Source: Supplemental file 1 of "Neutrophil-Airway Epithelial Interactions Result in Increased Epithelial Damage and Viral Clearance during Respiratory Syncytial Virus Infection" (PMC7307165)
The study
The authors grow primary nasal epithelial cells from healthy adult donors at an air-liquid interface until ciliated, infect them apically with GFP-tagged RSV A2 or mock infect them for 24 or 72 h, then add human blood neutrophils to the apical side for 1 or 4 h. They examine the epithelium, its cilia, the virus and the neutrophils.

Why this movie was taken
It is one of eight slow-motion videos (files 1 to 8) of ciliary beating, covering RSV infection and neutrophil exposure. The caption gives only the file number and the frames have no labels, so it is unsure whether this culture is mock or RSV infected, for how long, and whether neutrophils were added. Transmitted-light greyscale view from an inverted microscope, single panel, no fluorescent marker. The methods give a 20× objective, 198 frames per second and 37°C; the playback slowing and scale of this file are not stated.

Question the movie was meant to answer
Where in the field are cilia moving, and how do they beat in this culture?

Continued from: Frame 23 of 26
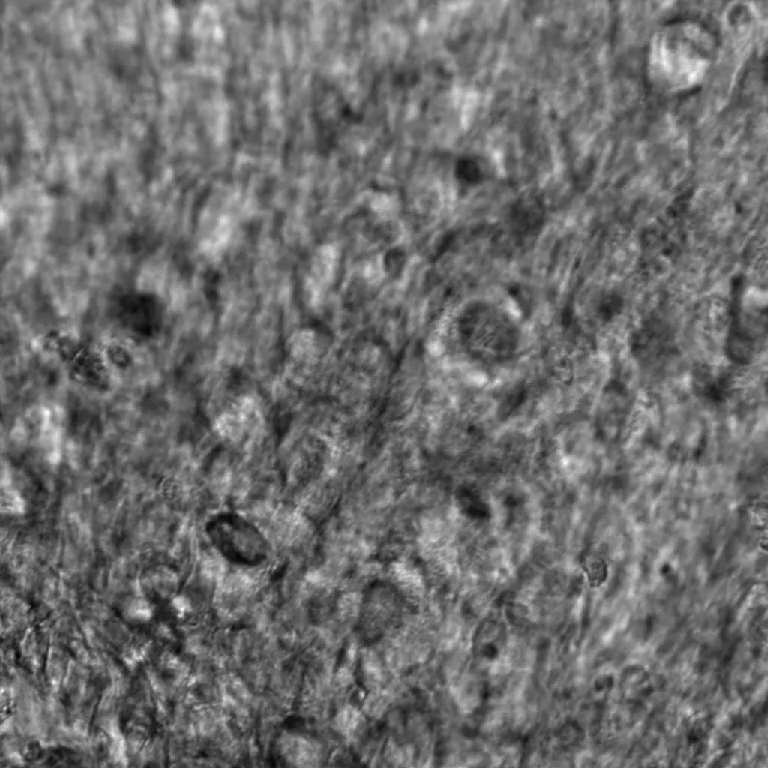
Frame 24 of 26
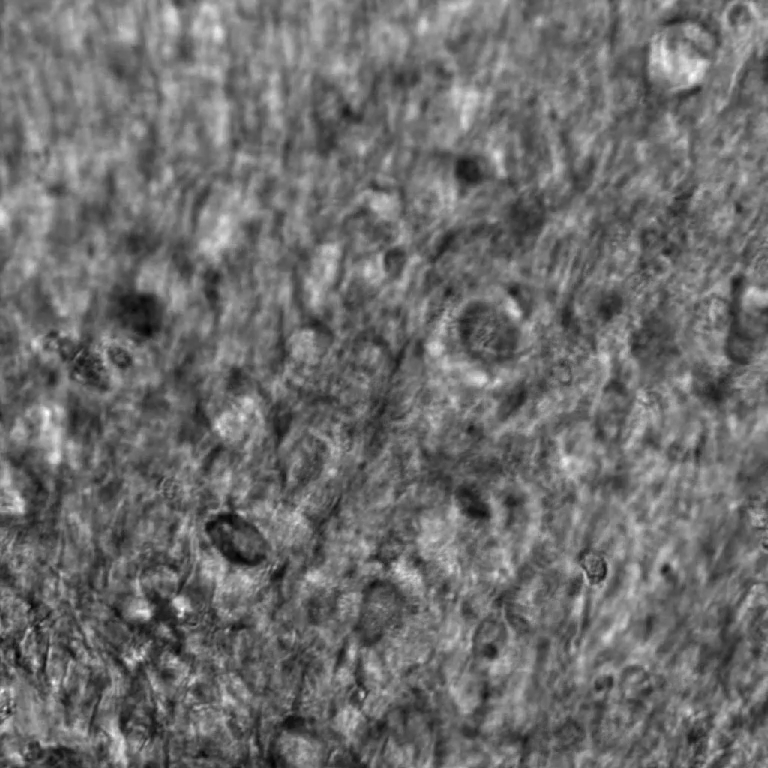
The ciliary tuft beside the small, sharply outlined body folds back as its cilia reverse their bend together. The broad rounded patch of streaks collapses into a compact dark fan against the oval cell within one frame, whereas the last closing took about two. This variable closing again fits sparse samples falling at different points of a quick beat, although uneven beating is possible, so the effective stroke remains unidentified.

The small body becomes a tilted oval and shifts sideways relative to the tuft, neither clearly toward it nor away, so its phase is between the two pairings seen before. Its attached streak stands out more clearly beneath it, so it still looks tethered and rocked.

The second small body shows an oval outline again, but a fainter one than early in the movie, so it has not returned to its former state. The second tuft's main dark streak starts to weaken, four frames after its last fading. The grainy edge body shifts contour in place and the dark oval body stays still, so no transport is visible.

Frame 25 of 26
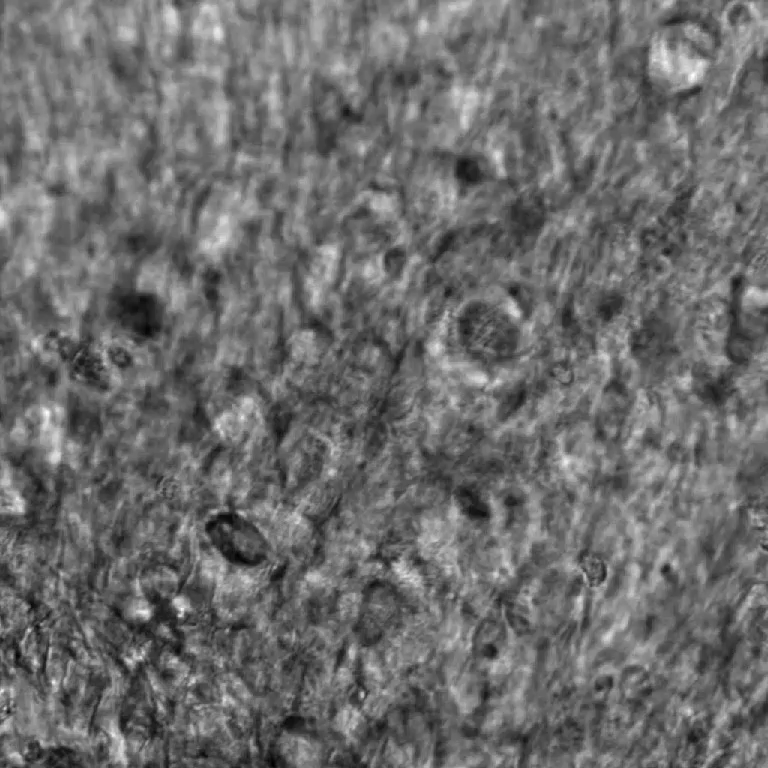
The ciliary tuft beside the small, sharply outlined body is probably starting another outward swing, as its cilia begin to bend back from the folded position. Its compact fan against the oval cell loosens into several splayed dark streaks, but the broad rounded patch has not re-formed. A full opening was last seen two frames ago, so this partial stage fits the three-to-four-frame repeat without fixing the true beat rate.

The small body shifts slightly toward the tuft and turns more angular, with the streak beneath it still attached, as a tethered object tilting would. The second small body's outline opens on one side. The second tuft's main dark streak fades, five frames after its last fading, so it keeps its own slower rhythm. A compression refresh at this frame changes the whole picture slightly, so only the larger local changes are read as motion.

The grainy edge body changes contour in place and the dark oval body stays still. Beating thus continues in many scattered patches without visible transport, and the quieter areas cannot be called immotile.

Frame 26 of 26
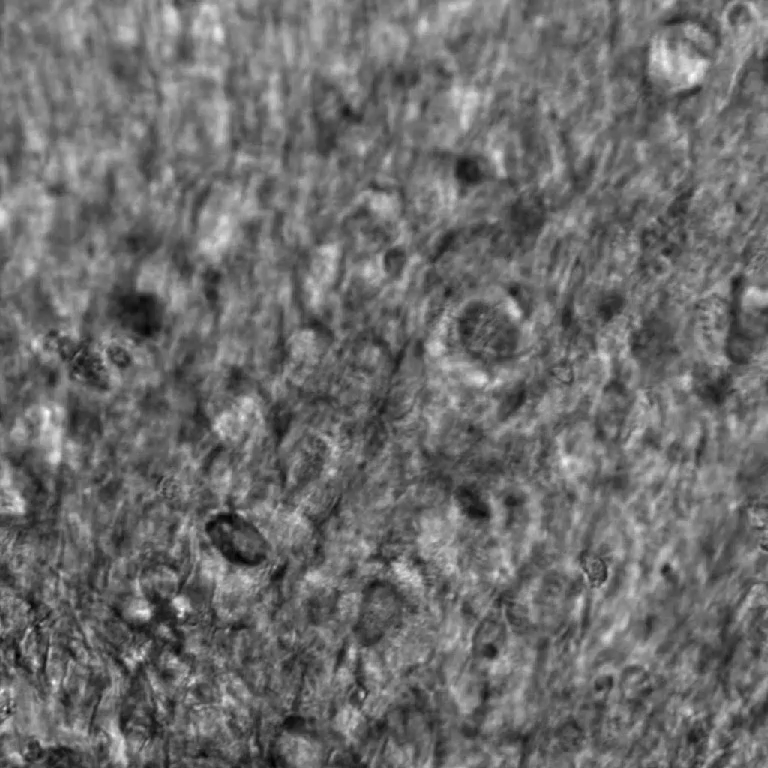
The ciliary tuft beside the small, sharply outlined body completes its outward swing, as its cilia bend together. The splayed streaks against the oval cell spread into the broad rounded patch, three frames after the last full opening. The partial stage in the previous note was therefore a real opening, and the three-to-four-frame repeat holds to the end of the movie.

The small body moves slightly away from the tuft, the pairing of the first cycles, and its streak stays attached. The second small body becomes more triangular and remains faint. The second tuft's main dark streak sharpens again after its fading one frame ago, so it recovers out of step with the first tuft.

Taken together, the movie shows repeated beating in one well-resolved tuft and rhythmic change in many other patches, together more than a third of the field, each at its own steady pace and without visible transport. Whether the quieter areas have still cilia, out-of-focus cilia, strokes too small to resolve or none stays open. So do true beat frequency, effective-stroke direction, and any contribution from RSV or neutrophils.

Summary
This nasal epithelium carries multiciliated cells, whose dynein motors slide axonemal microtubules to bend cilia back and forth. Coordinated beating normally moves mucus and trapped virus. Here the best-resolved tuft, beside a small, sharply outlined body, swings repeatedly. It is open near frames 1, 5, 9, 12, 16, 19, 23 and 26 and folded near 3, 7, 11, 14, 17, 21 and 24. A second tuft, between the large round cell and the edge of the view, alternates more slowly: its dark streaks fade near frames 6, 11, 16, 20 and 25. Change is not limited to these. About two fifths of the field changes, and most of that repeats rhythmically. Two small bodies and a grainy body at the edge rock in place; the second small body also looks turned or defocused from about frame 19. The outlines of the large round cell and dark oval body stay fixed, and the field as a whole does not drift or flow.

Real times are unsafe. Twenty-six consecutive recorded frames would span about 0.13 s and give an implausible 40 to 60 beats a second, so the file probably skips frames. Comparable RSV-infected nasal cultures beat at 13 to 15 per second (PMC7406857); at that rate the file would keep about one frame in three or four.

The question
The movie answers this largely for where, and partly for how. Rhythmic change lies in scattered patches over about 35 to 40% of the field, commonest around and beyond the large round cell and near the two small bodies. It is sparsest in the streaked sheet beside the bright round body in the far corner, and weak in the tangled area. Each patch goes back and forth at a steady rate of its own, mostly four to five frames per cycle, about 3.7 in the best-resolved tuft and 4.8 in the second. Closing of the first tuft takes one frame at 16–17 and 23–24 but about two at 19–21, so effective and recovery strokes cannot be separated. Quiet areas may hold still cilia, unfocused cilia, small strokes or none, and rocked material can count as beating. Three other unlabelled files of the set, examined in the same way, also show widespread rhythmic motion, so infection and neutrophil exposure cannot be judged.

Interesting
1. The patches keep different, steady rates: about 3.1 frames per cycle at the edge body, 3.4 in the streak beneath the small body, 3.7 in the first tuft, 4.2 in a ladder of fine streaks near the large round cell and 4.8 in the second tuft. Each rate is nearly the same in overlapping early and late stretches. Neighbouring cells therefore probably beat at their own pace rather than as one wave. Confidence is moderate, because faster beats could be aliased. Frequency maps from the original 198-per-second recording would test it.

2. The small body swings by less than a tenth of its width and changes phase with the tuft: away at the first openings, toward it at those of frames 12, 16 and 19, and near its first pairing by frame 26. The streak beneath it beats slightly faster than the tuft, so a slow phase slip between neighbours sharing one tethered load would explain this. Confidence is low to moderate. Tracking it at full speed, before and after gentle washing or mucus-loosening treatment, would test this.

3. Beating rocks material without moving it, so widespread local motion may not produce clearance. Tethering, poor coordination between unequal rates or a short recording could explain this. Confidence is moderate for no visible transport and low for cause. Tracking added beads, then staining cilia and mucus in the same field, would help.

